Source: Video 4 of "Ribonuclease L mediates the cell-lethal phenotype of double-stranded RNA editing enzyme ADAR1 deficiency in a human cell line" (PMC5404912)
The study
The authors use CRISPR/Cas9 to knock out genes of the double-stranded RNA response in human A549 lung adenocarcinoma cells, singly or together, and follow cell number and cell death by live imaging. ADAR1 edits double-stranded RNA; RNase L is an enzyme that cuts single-stranded RNA once activated.

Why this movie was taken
It is one of four matched movies in which cells lacking RNase L, with or without ADAR1, receive a lentivirus carrying either normal RNase L or the catalytically inactive mutant R667A. Here the cells lack both RNase L and ADAR1 and receive R667A; no double-stranded RNA is added. Single panel, IncuCyte imaging: grey cell image with Syto 60-Red (red, enters all cells, used for total count) and Sytox-Green (green, enters only dead cells). Printed clock runs from day 0, 0:00 to day 3, 0:00 (0–72 h after transduction); 25 frames, about 3 h apart if evenly spaced. Field 0.95 x 0.71 mm; scale bar 200 µm.

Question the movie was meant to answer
How do the cell layer and the red and green signals behave over three days in these cells after they are given the mutant enzyme?

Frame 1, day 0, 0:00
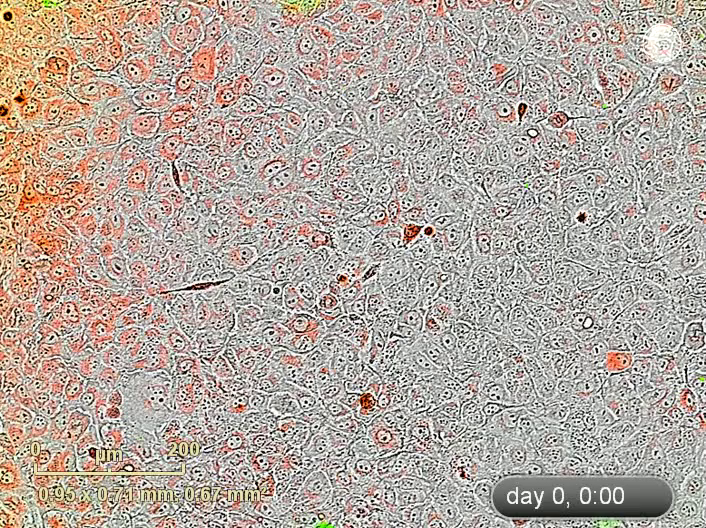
These are A549 lung adenocarcinoma cells, an epithelial line that grows as a flat, adherent sheet. In a normal cell, ADAR1 converts adenosines to inosines in the cell's own double-stranded RNA, which weakens its duplexes. From other work, unedited duplexes can activate OAS enzymes, whose product, 2-5A, makes RNase L dimerise and cut single-stranded RNA, including ribosomal RNA; sustained cutting can lead to apoptosis. These cells lack both ADAR1 and RNase L, so the trigger may be present but the nuclease is missing. R667A restores the protein without its cutting activity, testing whether catalysis, rather than transduction or the protein's mere presence, decides survival.

At the start the population looks healthy. Spread, polygonal cells form an almost confluent layer, with clear oval nuclei and prominent nucleoli that suggest active ribosome production. Sytox, which needs a ruptured membrane to reach DNA, marks only a few scattered specks and patches, so most cells have intact membranes. A few compact or spindle-shaped cells take up Syto 60 strongly; they may be rounding for division, poorly attached or dying. Syto 60 is weak in most others, and its broad rise toward one side, shared with a Sytox-channel haze, is probably uneven background, so it should not be read as cell density.

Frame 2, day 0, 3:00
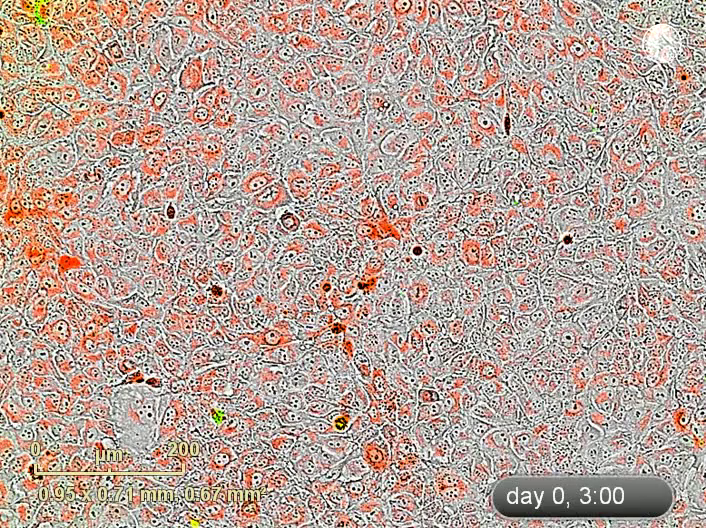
The living cells are loading with Syto 60, and the sheet itself has barely changed. Syto 60 now fills the cytoplasm around the nuclei of many cells across the layer, including areas that were almost unstained at the start, while the nuclei stay comparatively pale. A population cannot multiply that much in three hours, so the rise probably reflects dye equilibrating across membranes and binding cytoplasmic nucleic acid, perhaps largely RNA, rather than growth.

The cells remain spread and closely joined, with clear nucleoli, and Sytox marks only a few isolated patches, so there is no wave of membrane rupture. Some dark spindle-shaped cells seem to have shortened into compact bodies, which may mean loosely attached cells are retracting or moving over the sheet.

Lentiviral genomes usually need many hours to be reverse-transcribed, integrated and expressed, so little R667A is probably present yet. This is still a baseline, not a test of the mutant.

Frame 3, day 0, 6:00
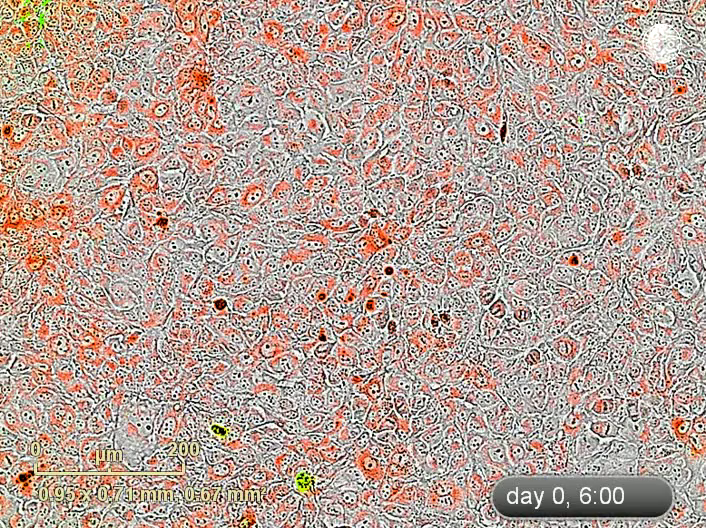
The sheet is holding steady and some of its cells are probably still dividing. Several rounded cells now have a dark bar across an otherwise clear centre, which fits chromosomes aligned on a metaphase plate, although no single cell can be followed through division at this spacing. Their neighbours remain flat and tightly joined with distinct nucleoli, so there is no sign of a general stop in growth.

Syto 60 still fills the cytoplasm of many cells but has not risen again as it did in the first interval, which supports dye loading rather than multiplication. Sytox marks only a few cells, including one that has become a compact, dark body, probably condensing after its membrane failed. Such isolated deaths look like ordinary turnover. Some compact, strongly Syto 60-stained bodies have shifted relative to the sheet without taking up Sytox; they are probably loosely attached cells whose membranes are still intact.

R667A expression is probably still low, so this survival does not yet test the mutant.

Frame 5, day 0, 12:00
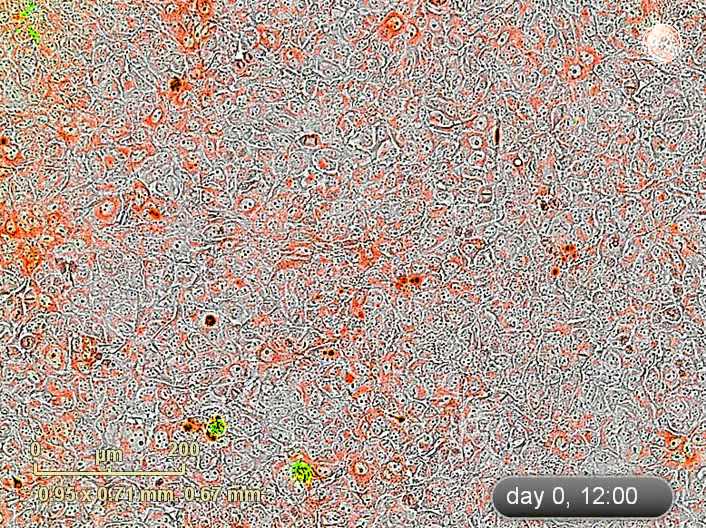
The sheet is becoming more crowded, probably because its cells keep dividing. Nuclei and nucleoli sit closer together across much of the layer, and the group of rounded, metaphase-like cells seen at 6:00 is gone by 9:00, with a few similar cells elsewhere at 12:00, as expected if mitosis takes about an hour or less. Syto 60 has weakened in many cytoplasms even as packing tightens. A limited dye supply may be shared among more cells, but bleaching or slow loss of the dye could do the same, so its brightness is a poor direct measure of cell number here.

A few cells are still dying. One compact, strongly Syto 60-stained body had become a cluster of small bodies by 9:00, still Sytox-negative at 12:00. This resembles apoptotic fragmentation with membranes still sealed, so some bodies I called loosely attached cells are probably dying. The condensed Sytox-positive cell has become round and granular, but Sytox has not spread through the sheet. R667A may be starting to accumulate, but its expression is not visible.

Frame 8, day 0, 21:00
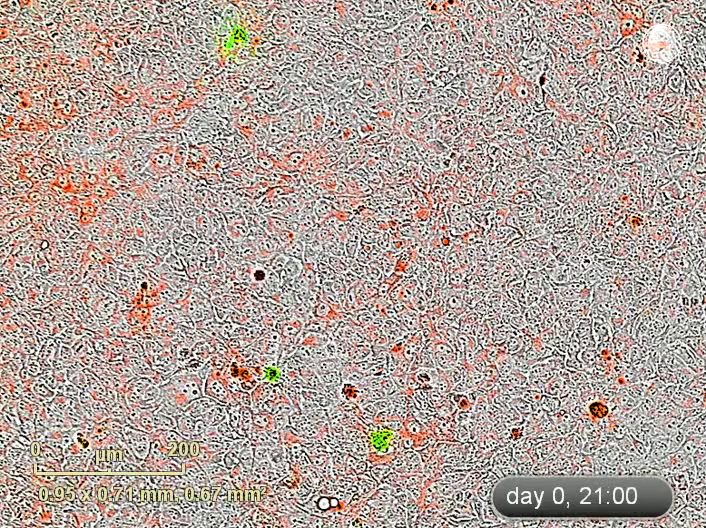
The sheet keeps getting denser while a few of its cells complete apparently separate deaths. By 21:00 the nuclei and paired nucleoli are smaller and more tightly packed, without gaps, as expected if division outpaces loss. Cytoplasmic Syto 60 continues to fade, its strongly stained area falling from about 15% of the field at 6:00 to about 6%. That is probably too steep for dye shared among daughter cells alone, since it exceeds what one division per cell would give, so the dye is probably also bleaching or being lost from the cells.

One compact, strongly Syto 60-stained body that excluded Sytox through 18:00 is surrounded by Sytox at 21:00, so its membrane has probably failed after hours of staying sealed. Allowing for the field shift after 18:00, it is not the earlier corner patch, which has left the view. A second cell contracts into lobes by 18:00 and small bodies by 21:00, while an angular, darkly stained cell rounds up; both still exclude Sytox, and the first resembles apoptosis.

Around them the layer stays intact, so these deaths do not spread. Some R667A may be present by now, but no broad toxicity is visible; late effects remain possible.

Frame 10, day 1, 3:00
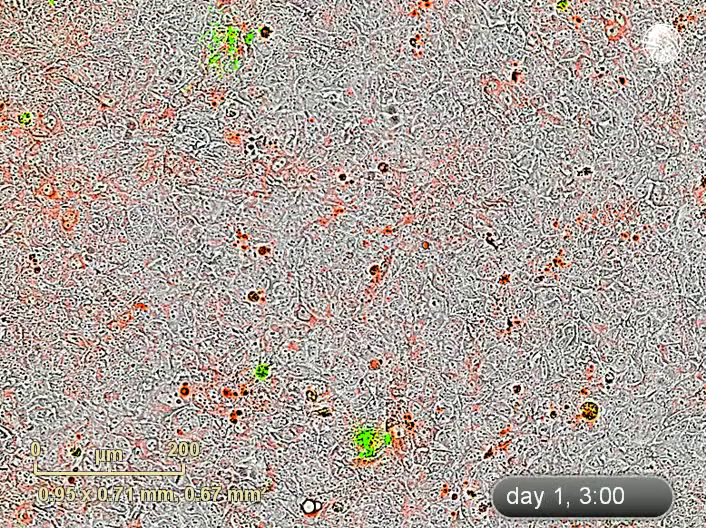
The sheet stays confluent, but more of its cells are now dying, or more remnants are collecting on top. By 1:03:00, compact, strongly Syto 60-stained bodies and clusters of small bodies have appeared across much of the layer, many with an apoptotic look. Most exclude Sytox, so their membranes are probably still sealed, and the Sytox signal undercounts dying cells at this moment.

A few go further. Near one edge, a darkly stained cell has probably become the compact Sytox-positive body present from 1:00:00, and the large rounded body seen earlier is turning granular, perhaps beginning to leak. Two ruptured corpses are breaking up: the one that burst by 21:00 spreads into a wide field of specks, and an older one, Sytox-positive since 6:00, loses its round outline at 1:00:00 but stays strongly stained. A smaller corpse of similar age remains compact, so corpses do not all disperse on the same schedule.

The surrounding cells remain tightly packed with clear nucleoli, so there is no collapse. R667A cannot supply RNA cleavage; crowding, transduction stress or another double-stranded RNA sensor such as PKR could explain this rise, but the movie cannot separate them.

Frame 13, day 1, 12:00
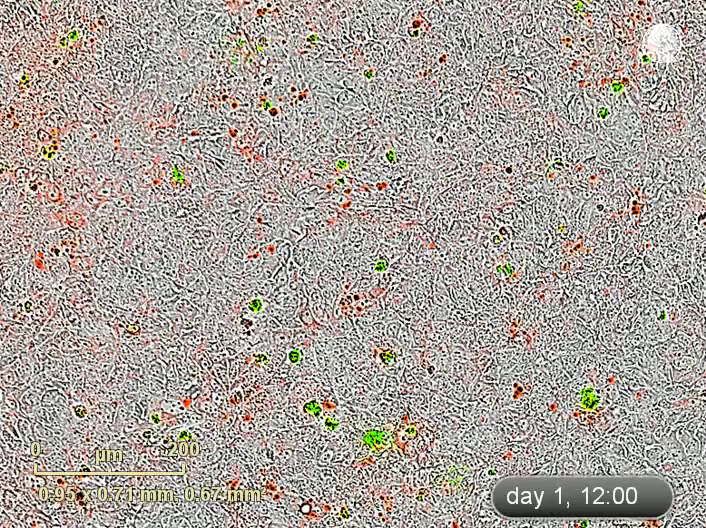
Cells that began dying earlier are now losing their membranes, so Sytox catches up with deaths it had missed. Several compact bodies that excluded Sytox at 1:03:00 take it up by 1:06:00 and stay positive, and the large granular body, which seemed about to leak, becomes strongly positive. This supports the idea of apoptosis followed by secondary necrosis, the late rupture of uncleared apoptotic cells. One cell moves faster: where no compact body was visible, a Sytox-positive cluster of fragments appears within three hours.

By 1:12:00 Sytox marks a few dozen scattered bodies, while new Sytox-negative clusters keep appearing, so death is continuing. The old diffuse patch fades almost completely, probably as its DNA degrades or disperses, so Sytox does not give a cumulative death count.

These cells remain a small minority, and the sheet around them stays closed and densely packed. R667A is probably expressed by now, yet no collapse is visible. Crowding or RNase L-independent signalling could explain the scattered losses.

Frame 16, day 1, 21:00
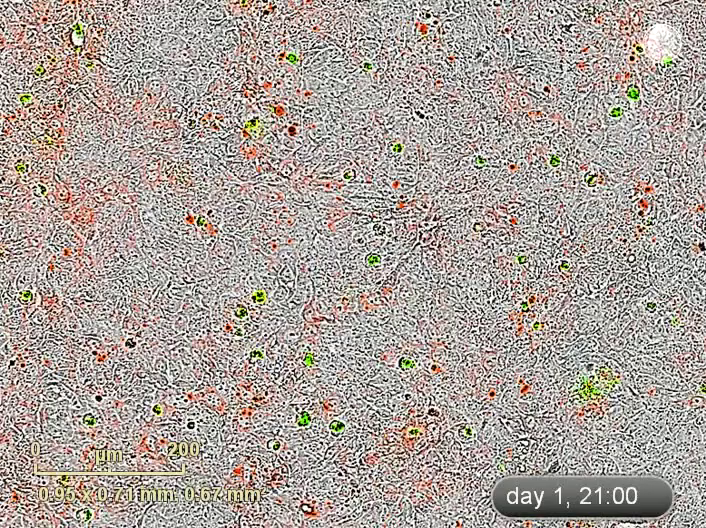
Deaths continue among these cells, but old remnants are disappearing too, so the number of Sytox-positive bodies stays at a few dozen instead of climbing. One cell shows the early steps: compact bodies appear by 1:15:00 where the sheet looked undisturbed, scatter into fragments by 1:18:00, and part of the cluster takes up Sytox by 1:21:00. This again fits apoptosis followed by membrane rupture.

Corpses then have different fates. The large granular body stays strongly positive through 1:18:00, then breaks into a weak, diffuse patch as its DNA probably disperses or is degraded. One cluster gains Sytox by 1:15:00 and almost loses it within six hours, while several compact bodies stay positive throughout, perhaps because their chromatin is better contained.

Near the middle of the field, elongated cells converge on a focus, perhaps from local tension in the packed layer. Elsewhere the sheet stays closed. With R667A probably present by now, this argues against the protein itself being broadly toxic, though its expression is not visible.

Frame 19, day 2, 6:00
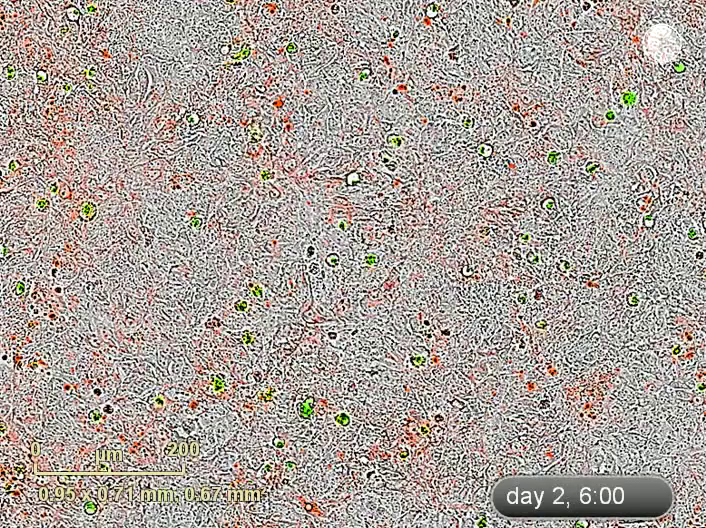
Cells keep dying singly, and Sytox-positive bodies are now somewhat more numerous, though the sheet survives around them. Two cells set a quick pace. One is an intensely Syto 60-stained mass by 2:00:00, where no such body stood three hours earlier; part of it takes up Sytox by 2:03:00, and only weak fragments remain by 2:06:00. The other is already rounded and faintly Sytox-positive when first recognisable, then brightens. Some membranes therefore fail within about three hours, unlike the bodies that stayed sealed longest.

The large corpse's diffuse patch loses almost all its Sytox by 2:03:00, yet Syto 60-stained granules persist there. This fits loss of accessible DNA while other debris remains, perhaps RNA-rich or engulfed by neighbours.

The converging focus of cells is now less distinct, so any local tension was probably temporary. The closed, crowded layer suggests division still compensates for losses. Persistent death without collapse fits a background, RNase L-independent process, though its cause remains unresolved.

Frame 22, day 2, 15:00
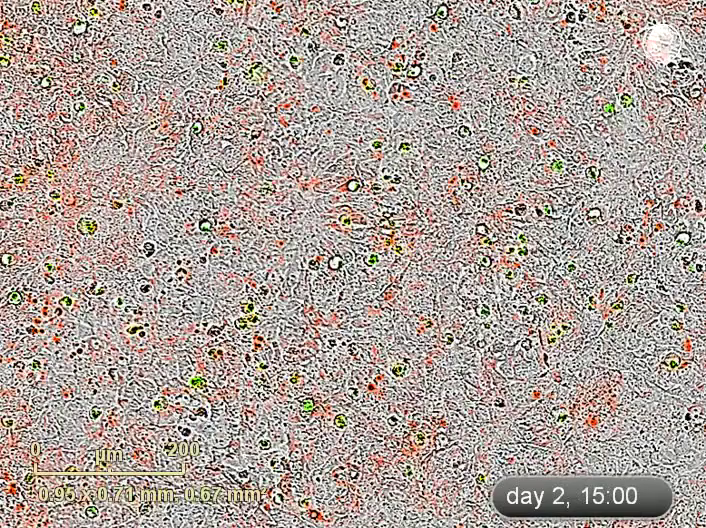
More cells are now dying, or more corpses are staying on the sheet, and the rise is clearest by 2:15:00. Dark, compact bodies and clusters of small bodies have multiplied across the layer. Many exclude Sytox, and the number of Sytox-positive bodies falls from nearly 70 to about 50 in the last three hours, so early death again outpaces membrane rupture, although a slight focus change may make bodies on top of the sheet stand out more.

In one previously smooth region, a row of compact bodies appears by 2:12:00, some already Sytox-positive, and becomes scattered fragments and a Sytox-positive clump within three hours. Nearby, Syto 60-stained fragments build up from 2:09:00, perhaps from several neighbouring deaths. Meanwhile, several bright corpses lose Sytox, so a modest Sytox signal hides this turnover.

The surrounding cells still form a closed, crowded layer. Crowding and nutrient depletion after nearly three days are the likelier causes of the increase. PKR signalling after ADAR1 loss is possible, since PKR is activated and contributes to death in other ADAR1-dependent cell lines (PMC6303303), but it does not seem necessary: in the matched movie of R667A-treated cells that keep ADAR1, Sytox-positive bodies are at least as numerous at this time.

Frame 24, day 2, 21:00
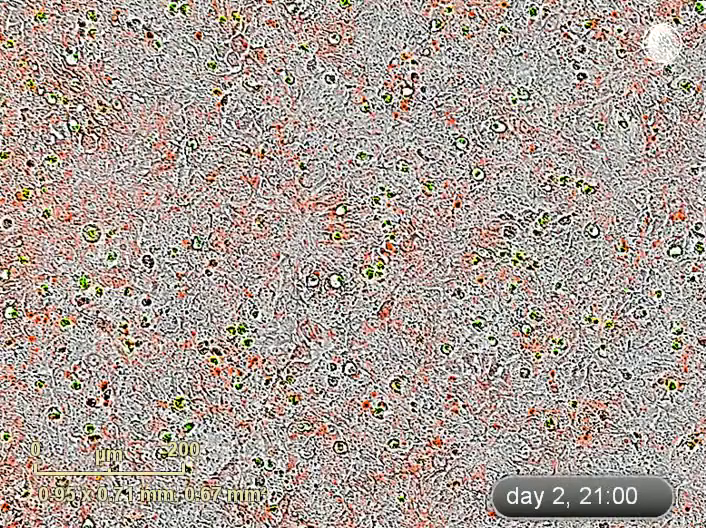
Cells are still dying individually, and many are now moving from sealed apoptosis to membrane rupture, so Sytox-positive bodies become somewhat more numerous, many of them small. One cell shows the whole course: where the sheet looked undisturbed at 2:15:00, it is shrunken and angular by 2:18:00 and Sytox-positive by 2:21:00. Not all move that fast. A group of dark fragments seen at 2:18:00 becomes compact, strongly Syto 60-stained bodies by 2:21:00 that still mostly exclude Sytox.

Three neighbouring corpses keep their Sytox throughout while Syto 60-stained fragments scatter beside them, and a speckled Syto 60 patch elsewhere thins as debris disperses or is cleared.

The sheet between them stays closed and tightly packed, so the late rise in death has not become a collapse. Catalytically dead RNase L therefore appears compatible with survival of most of these cells, assuming it is expressed. Only the matched wild-type movie can show whether RNA cleavage would kill them.

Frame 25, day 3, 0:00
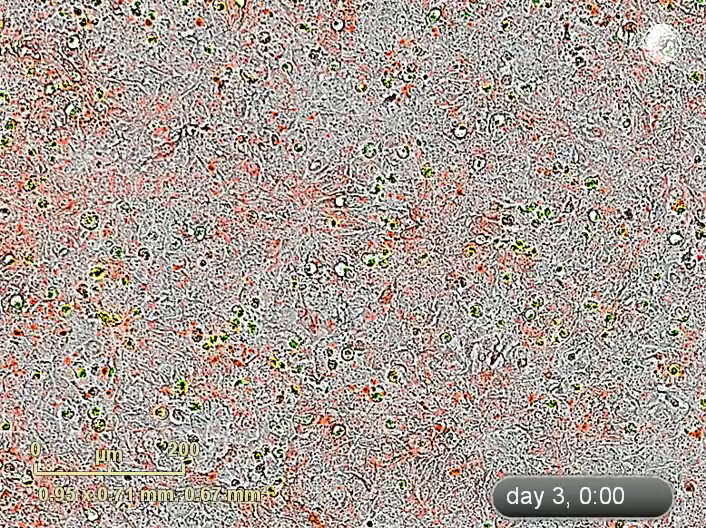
The cells end three days still as a closed, crowded sheet, with deaths scattered through it rather than spreading. Sytox-positive bodies show no clear net rise, staying near 65, because gains and losses continue together: in one area an elongated, Sytox-positive clump lies where only small dark bodies stood three hours earlier, while a strongly positive corpse nearby is no longer distinct. The large round corpse and the clustered neighbours persist, with Syto 60-stained fragments still beside them.

A few small groups of cells are now dark, stretched and pleated. The clearest groups did not fold in one step: their cells already looked stretched at 2:18:00, and the folds have since become darker and sharper. Overcrowding probably makes the layer buckle or start to lift there, although local contraction could look the same.

So R667A, if expressed, did not cause wholesale death. In the matched movie, the same double-knockout cells given wild-type RNase L have mostly rounded up or detached by this time, leaving much of the surface bare. That contrast supports lethality needing RNase L's cutting activity, provided the mutant is expressed at a similar level. R667A-treated cells that keep ADAR1 also end closed, with at least as many Sytox-positive bodies, so the scattered deaths do not require loss of ADAR1; their cause remains unexplained.

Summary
In other work, RNA left unedited without ADAR1 can activate OAS, whose product 2-5A makes RNase L cut RNA and kill cells (PMC6669771). These cells lack both proteins and receive R667A, which cannot cut. They begin as a nearly confluent, healthy sheet with few Sytox-positive bodies. Syto 60 loads by day 0, 3:00, and metaphase-like cells at 6:00 suggest division. By 21:00 smaller, closely packed nuclei show crowding. From day 1, 3:00, apoptotic-looking bodies become common, mostly still excluding Sytox. Their membranes then fail, so about 35 to 40 bodies are Sytox-positive by day 1, 12:00. Deaths continue one cell at a time while old corpses lose Sytox, which slows the net rise. Dark, mostly Sytox-negative bodies increase again around day 2, 15:00, and about 65 Sytox-positive bodies, many small, are present at day 3, 0:00. The sheet never opens, so division probably replaces the losses. A few groups of cells stretch by day 2, 18:00 and end dark and pleated.

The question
The cells keep a closed, increasingly crowded layer for three days. Cytoplasmic Syto 60 rises by 3:00, then fades as packing tightens, and later concentrates in bodies and fragments. It fades too steeply for sharing among daughter cells alone, and it also fades in the matched wild-type RNase L well, where cells are dying, so its brightness does not track cell number. Sytox-positive bodies go from a few (day 0, 0:00 and 12:00) to a few dozen (day 1, 12:00), about 50 (day 2, 6:00) and about 65 (day 3, 0:00), without collapse. The matched movies give this meaning. The same double-knockout cells given wild-type RNase L show widespread dying bodies by day 1, 3:00, gaps by day 1, 21:00 and mostly rounded or detached cells by day 2, 6:00. R667A-treated cells that keep ADAR1 stay closed, like these. Together they support survival depending on absence of RNase L catalysis, with one caveat: R667A expression is not visible in any of the movies.

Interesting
1. Death rises late although active RNase L is absent. R667A-treated cells that keep ADAR1 show a similar rise, ending with more Sytox-positive bodies (about 110) but fewer dark compact ones, so loss of ADAR1 and PKR signalling from it are not needed, though they could contribute. Crowding or nutrient loss is likelier. I am confident of the rise, but not of its cause, because each condition is a single field. Lower seeding densities, fresh medium, PKR knockout or caspase inhibition would separate these.

2. Corpses have different fates. Some rupture within about three hours, others stay sealed for many hours, and several lose Sytox while Syto 60-stained granules remain. One corpse stays Sytox-positive from day 0, 6:00 to about day 1, 15:00, then fades within about three hours. This could reflect DNA degradation, dispersal or engulfment by neighbours. I am fairly sure of the signal loss, but the mechanism is a guess. Faster imaging with annexin V, a caspase reporter and a pH-sensitive engulfment dye would test it, and would show how far Sytox undercounts total death.

3. Cells converge on a focus at day 1, 21:00 and have relaxed within hours, whereas small groups stretched by day 2, 18:00 look more deeply pleated at day 3, 0:00. Local tension or crowding may be buckling the layer. I am moderately sure of the shapes, less of the force. Z-stacks, actomyosin imaging and myosin inhibition would distinguish contraction from overcrowding.

